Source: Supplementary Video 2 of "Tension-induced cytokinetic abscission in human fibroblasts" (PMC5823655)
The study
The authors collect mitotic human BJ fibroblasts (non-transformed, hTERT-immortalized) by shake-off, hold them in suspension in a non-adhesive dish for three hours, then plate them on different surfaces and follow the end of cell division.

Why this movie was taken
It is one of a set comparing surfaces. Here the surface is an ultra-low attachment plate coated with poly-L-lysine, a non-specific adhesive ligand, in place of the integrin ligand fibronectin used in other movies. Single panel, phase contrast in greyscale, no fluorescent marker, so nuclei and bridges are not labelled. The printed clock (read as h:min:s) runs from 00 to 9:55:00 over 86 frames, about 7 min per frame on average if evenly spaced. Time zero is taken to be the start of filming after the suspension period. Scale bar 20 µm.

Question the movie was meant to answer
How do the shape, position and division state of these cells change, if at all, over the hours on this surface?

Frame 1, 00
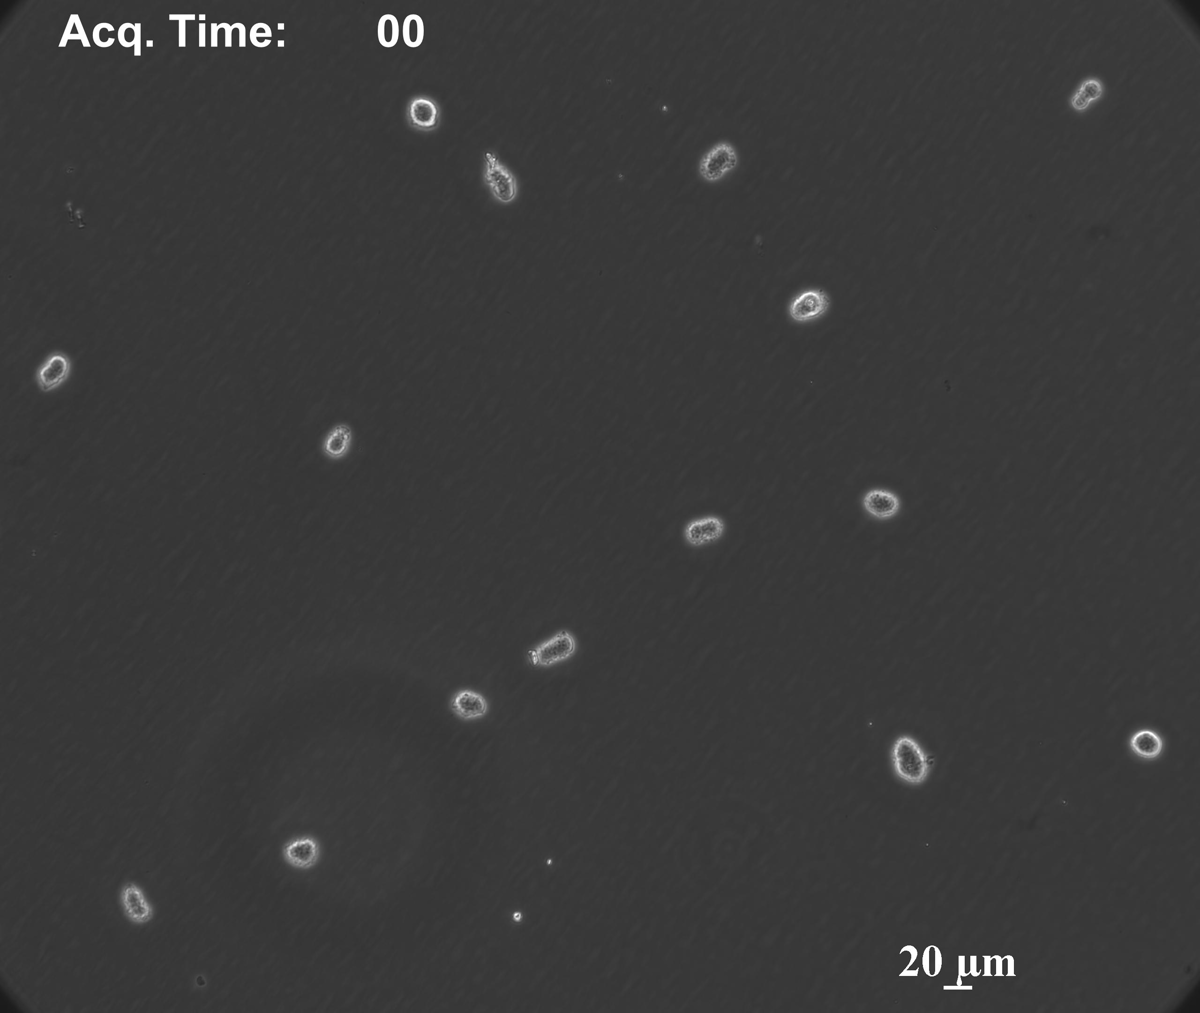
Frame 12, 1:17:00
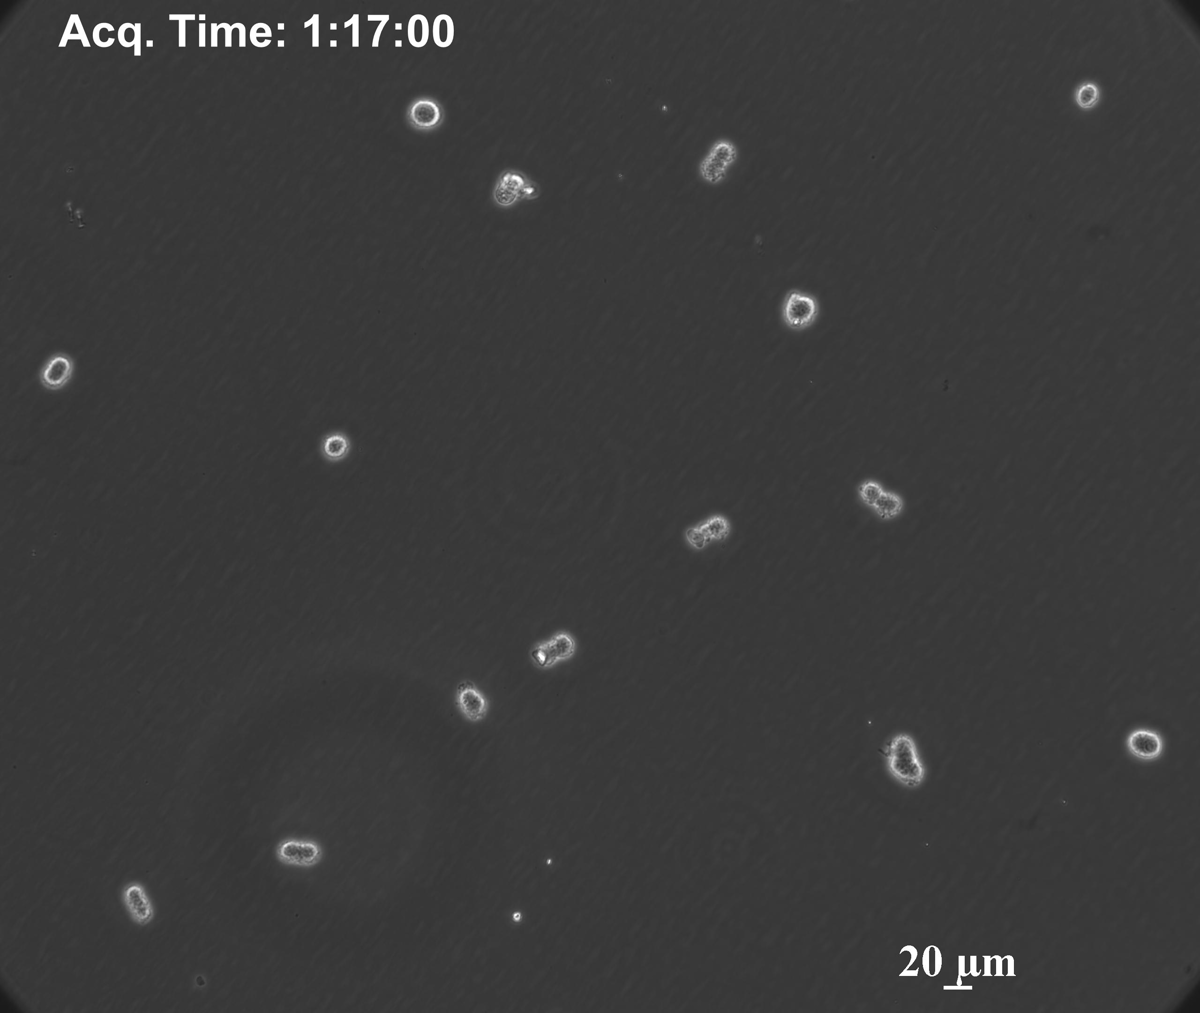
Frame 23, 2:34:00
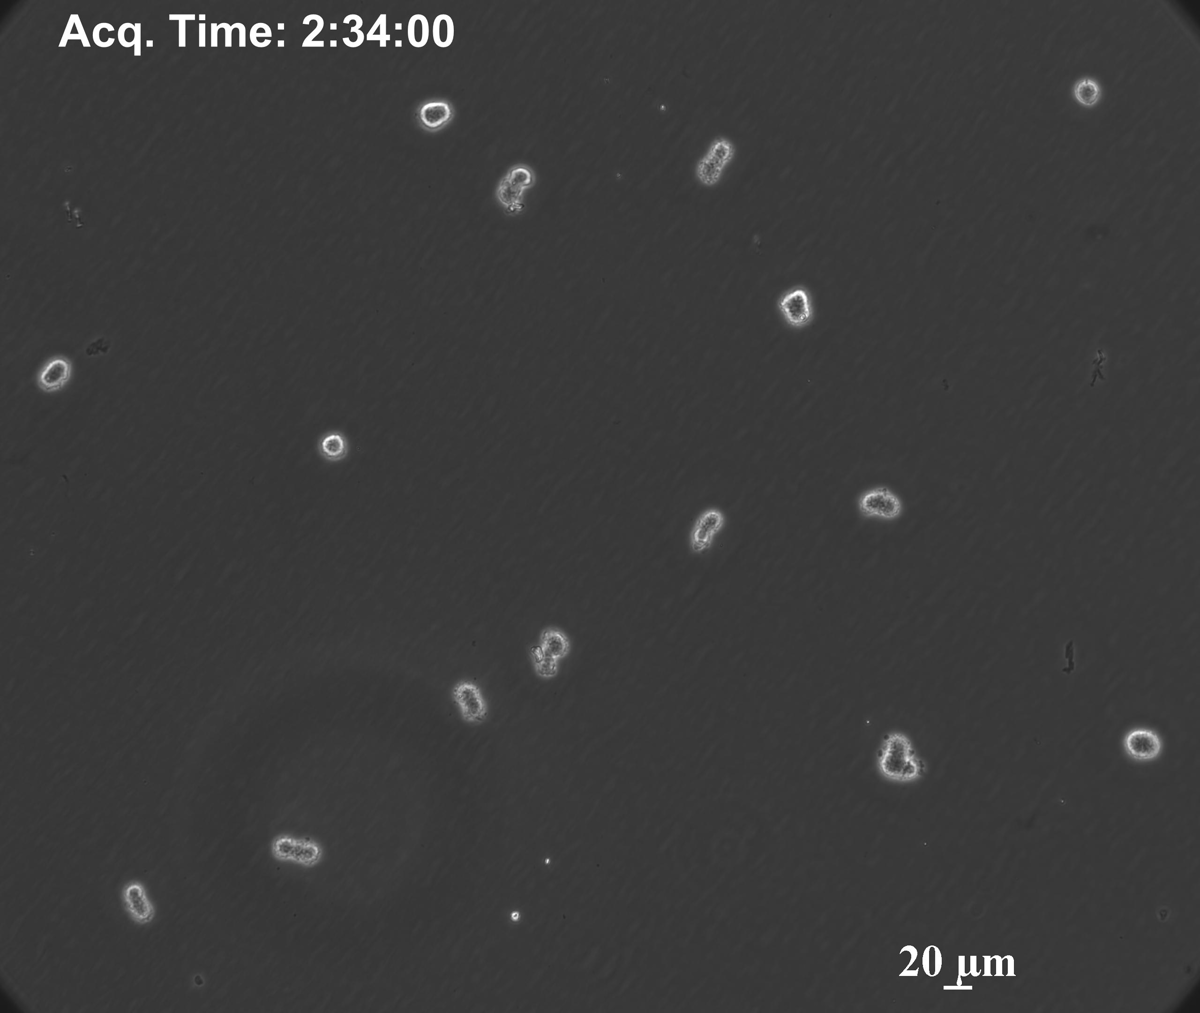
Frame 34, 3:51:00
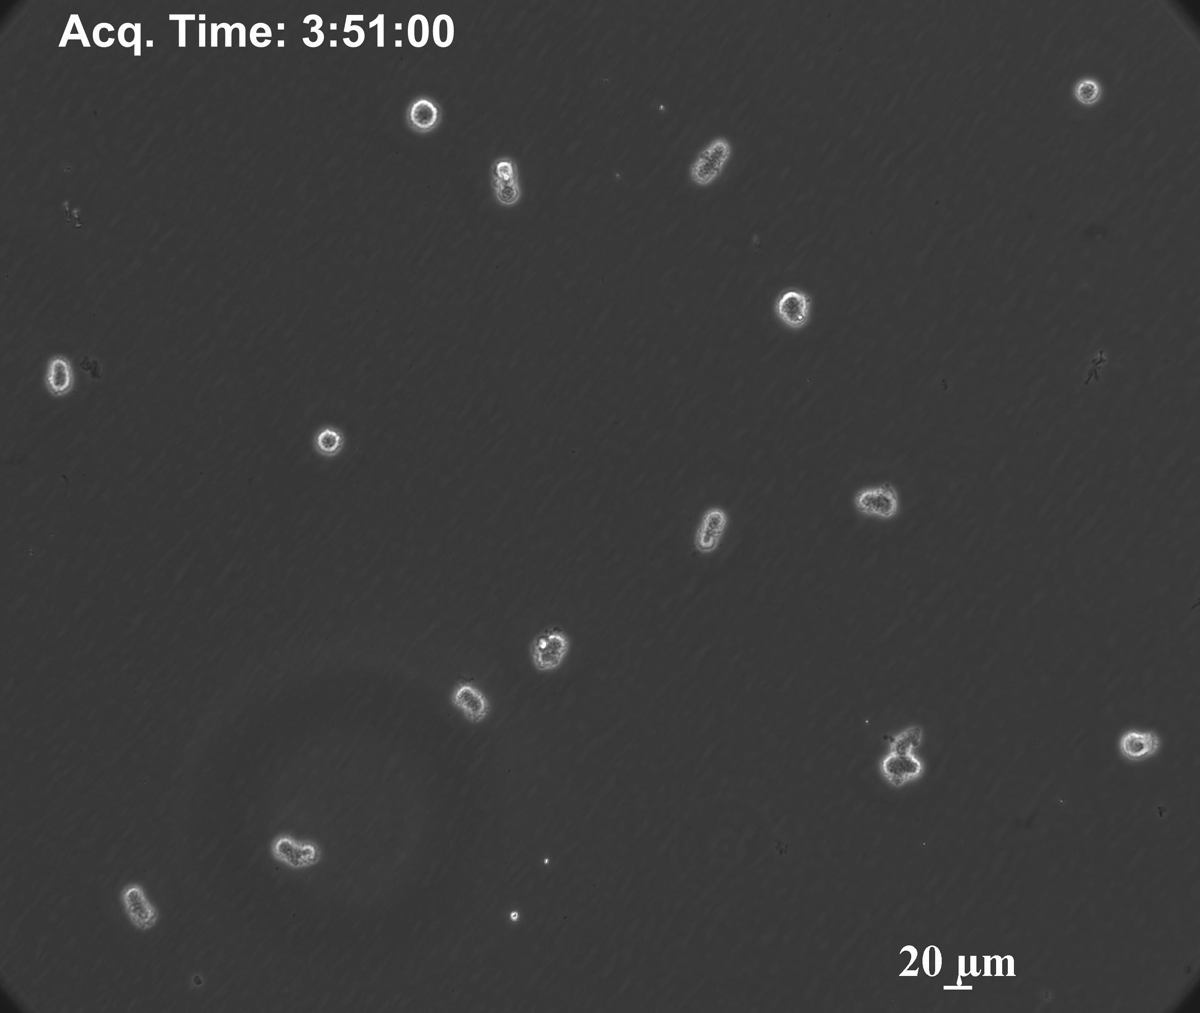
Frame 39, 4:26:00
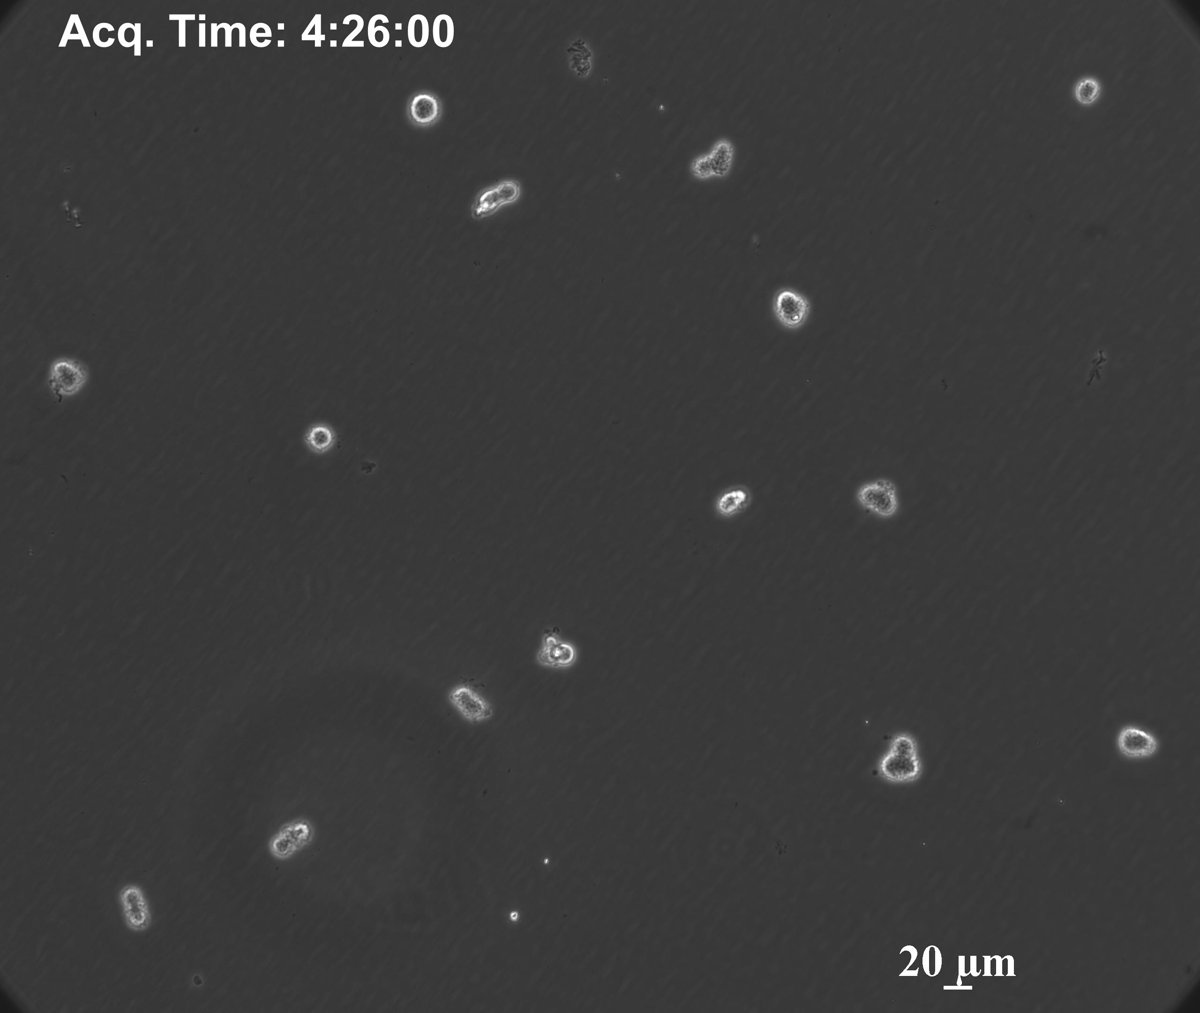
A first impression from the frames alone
Two distant small cells round up in the first hour, stay round for more than six hours, then lengthen again within about half an hour of each other. Seen: the cell left of centre is already oval at 00, is nearly round by 0:14-0:49, stays a small sphere until about 7:28, and is oval at 7:35 and two-lobed at 7:42-7:56. The far-upper-right cell is two-lobed at first, round by 1:17, and oval again, modestly at 7:35 and clearly by 8:10. This corrects the notes, which treated the left-of-centre cell as round from the start and so read its lobes as a first, late cleavage. Inference: there are three options. A bridged pair may have stood on end for hours and then fallen over. A furrow may have regressed and a second one ingressed along an old, marked plane. Or a rounded cell may have made a late first division. Lobes narrower than the sphere favour the last two, but the oval start favours a pair. Two cells with nearly the same time course could reflect a shared timer, such as time since mitotic collection, although two cells can coincide by chance. If the far-upper-right cell regained its old axis, permanent furrow regression, as proposed in the summary, becomes less likely.

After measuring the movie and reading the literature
Two round cells lengthen late, in different ways
Of two small cells that rounded up early on poly-lysine, one turned smooth and became two-lobed about 7.6 hours into filming and the other only became slightly oval, so their near-coincidence does not point to a shared timer, and without labelled nuclei or depth it is not certain that the first was a late division.

Mitotic BJ fibroblasts plated on poly-L-lysine cannot spread, and the source paper says they do not divide. Two small cells in Supplementary Video 2 were said to round up early, stay round over six hours, then lengthen within half an hour of each other, perhaps by a shared timer.

What cannot be decided comes first. Nuclei are unlabelled and there is no depth, so late division and a pair tipping over cannot be separated directly. The substitute test, comparing width when round with short width when lobed, looked favourable against a few bright control frames but failed with a wider set: 25 of 66 compact control frames were as wide as the left cell's final sphere, and 22 of 66 as wide as the upper-right cell.

The shapes are partly as described, in 2 of 15 tracked objects. The left cell is oval with a blebbing tip at first, round in frames 3-65, and two-lobed at 7:42. The upper-right cell is two-lobed until 0:56, round by 1:17 and oval from 8:10; its supposed change at 7:35 is no larger than an earlier fluctuation. Onsets are 28-35 min apart, depending on the cutoff.

The late events differ in kind. The left cell turns smooth and somewhat larger over half an hour, elongates at 7:35 and has a waist one frame later. The upper-right cell reaches an aspect ratio of only about 1.2, with no cleft. A third long-round cell does not lastingly re-elongate. A common timer is therefore not supported.

For the left cell, a late first cleavage is favoured at about 0.55: its long unbroken roundness and the sphere-ellipse-two lobes sequence look like mitosis. An upright pair remains at about 0.28, because its area, brightness and width overlap compact states of other pairs. For the upper-right cell, loss of an incomplete furrow is favoured at about 0.5, with an upright pair at 0.35.

The paper describes neither cell; it scores completed separation, about 2% on poly-lysine. Figs 2, 5 and 7 allow early regression and a few unfurrowed cells. The same group later reported prolonged G2 and delayed early mitosis on poly-lysine, without following the lingering prometaphase cells. What is left as new is at most one candidate late cleavage. The other three movies show spreading on fibronectin and cannot test it.

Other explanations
A. Bridged pair on end, then toppling. Left about 0.28; upper right about 0.35. For: compact bright states occur in other pairs (area 0.67-0.95 of median, brightness 1.35-1.58 times); the left cell's long round phase is area 0.71 and brightness 1.32 of its two-lobed state; widths overlap the wider controls. Against: a round run of 60 or more frames is far longer than in other objects with furrows (8 frames or fewer; one object of unclear type, x808 y305, reached 15), and the left cell becomes dimmer and larger, not brighter, before elongating.

B. Furrow regression and a second furrow on a marked plane. Left about 0.1. For: oval start. Against: no clear furrow at frames 1-5; axis -28 deg early, 76 deg late, though the cell could have rotated. For the upper right the axis differs by 24 deg but no second furrow is seen.

C. Shared timer. About 0.05. For: onsets 28-35 min apart. Against: events of different kind, threshold-dependent onset, a third round cell does nothing, n=2.

D. Blebbing or dying. Left about 0.05. Against: two similar lobes within 14 min of a smooth sphere. For the upper right, slow shape drift is a plausible reading of the small late elongation.

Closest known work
NEAREST, PMC9030014 (opened), same laboratory, BJ fibroblasts on PLL or in suspension. Same: longer G2 and early mitosis on PLL; 50% of released non-adherent cells still in prometaphase at 60 min; later about 60% bi-nucleated or prometaphase, the latter's fate not followed; most cells on PLL stay rounded in the first hour and later look abnormal. Differs: thymidine or nocodazole synchrony. Left as new: at most one candidate cell furrowing about 10.5 h after collection.
PMC9791049 (opened), review: furrows persist for days without integrin signals; cells whose furrow does not form or regresses become binucleate.
PMC5823655 (source, opened): furrow regressable before late ingression.
PMC12191188 (passages opened): stem cells dividing in suspension, some binucleate.
PMC7423972 (passages opened): mitotic swelling 10-30%.
PMC2198941 (abstract only): volume falls on rounding, recovers from metaphase to cytokinesis.
PMC5735089 (abstract only): detached Dictyostelium furrow but fail abscission.

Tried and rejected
- Width test: favourable with few, bright controls, not discriminating with 66-109 compact control frames. At threshold 20 the left sphere (1.12) is below most controls (94 of 109 at or above). Not used as support.
- Area ratio 1.23-1.26 as proof of one sphere becoming two: rejected; other objects span it, and it depends on threshold (1.18-1.24 against frame 65; 1.41-1.49 against frames 10-60).
- Lobe circle fits: 8.3 and 6.0 px against sphere 10.05 at frame 67, but frame 68 locks to an inner ring; no volume claim made.
- Swelling: outline diameter about 5%, ring about 11%; dimming at the same time.
- Shared timer: rejected, n=2 and unlike events.
- Upper-right elongation at 7:35: within its own earlier fluctuation.
- Whole-field disturbance at 7:35-8:10: frame differences within the movie range.
- Six literature searches found no report of a late first furrow in long-round fibroblasts; only openly licensed titles and abstracts are covered.

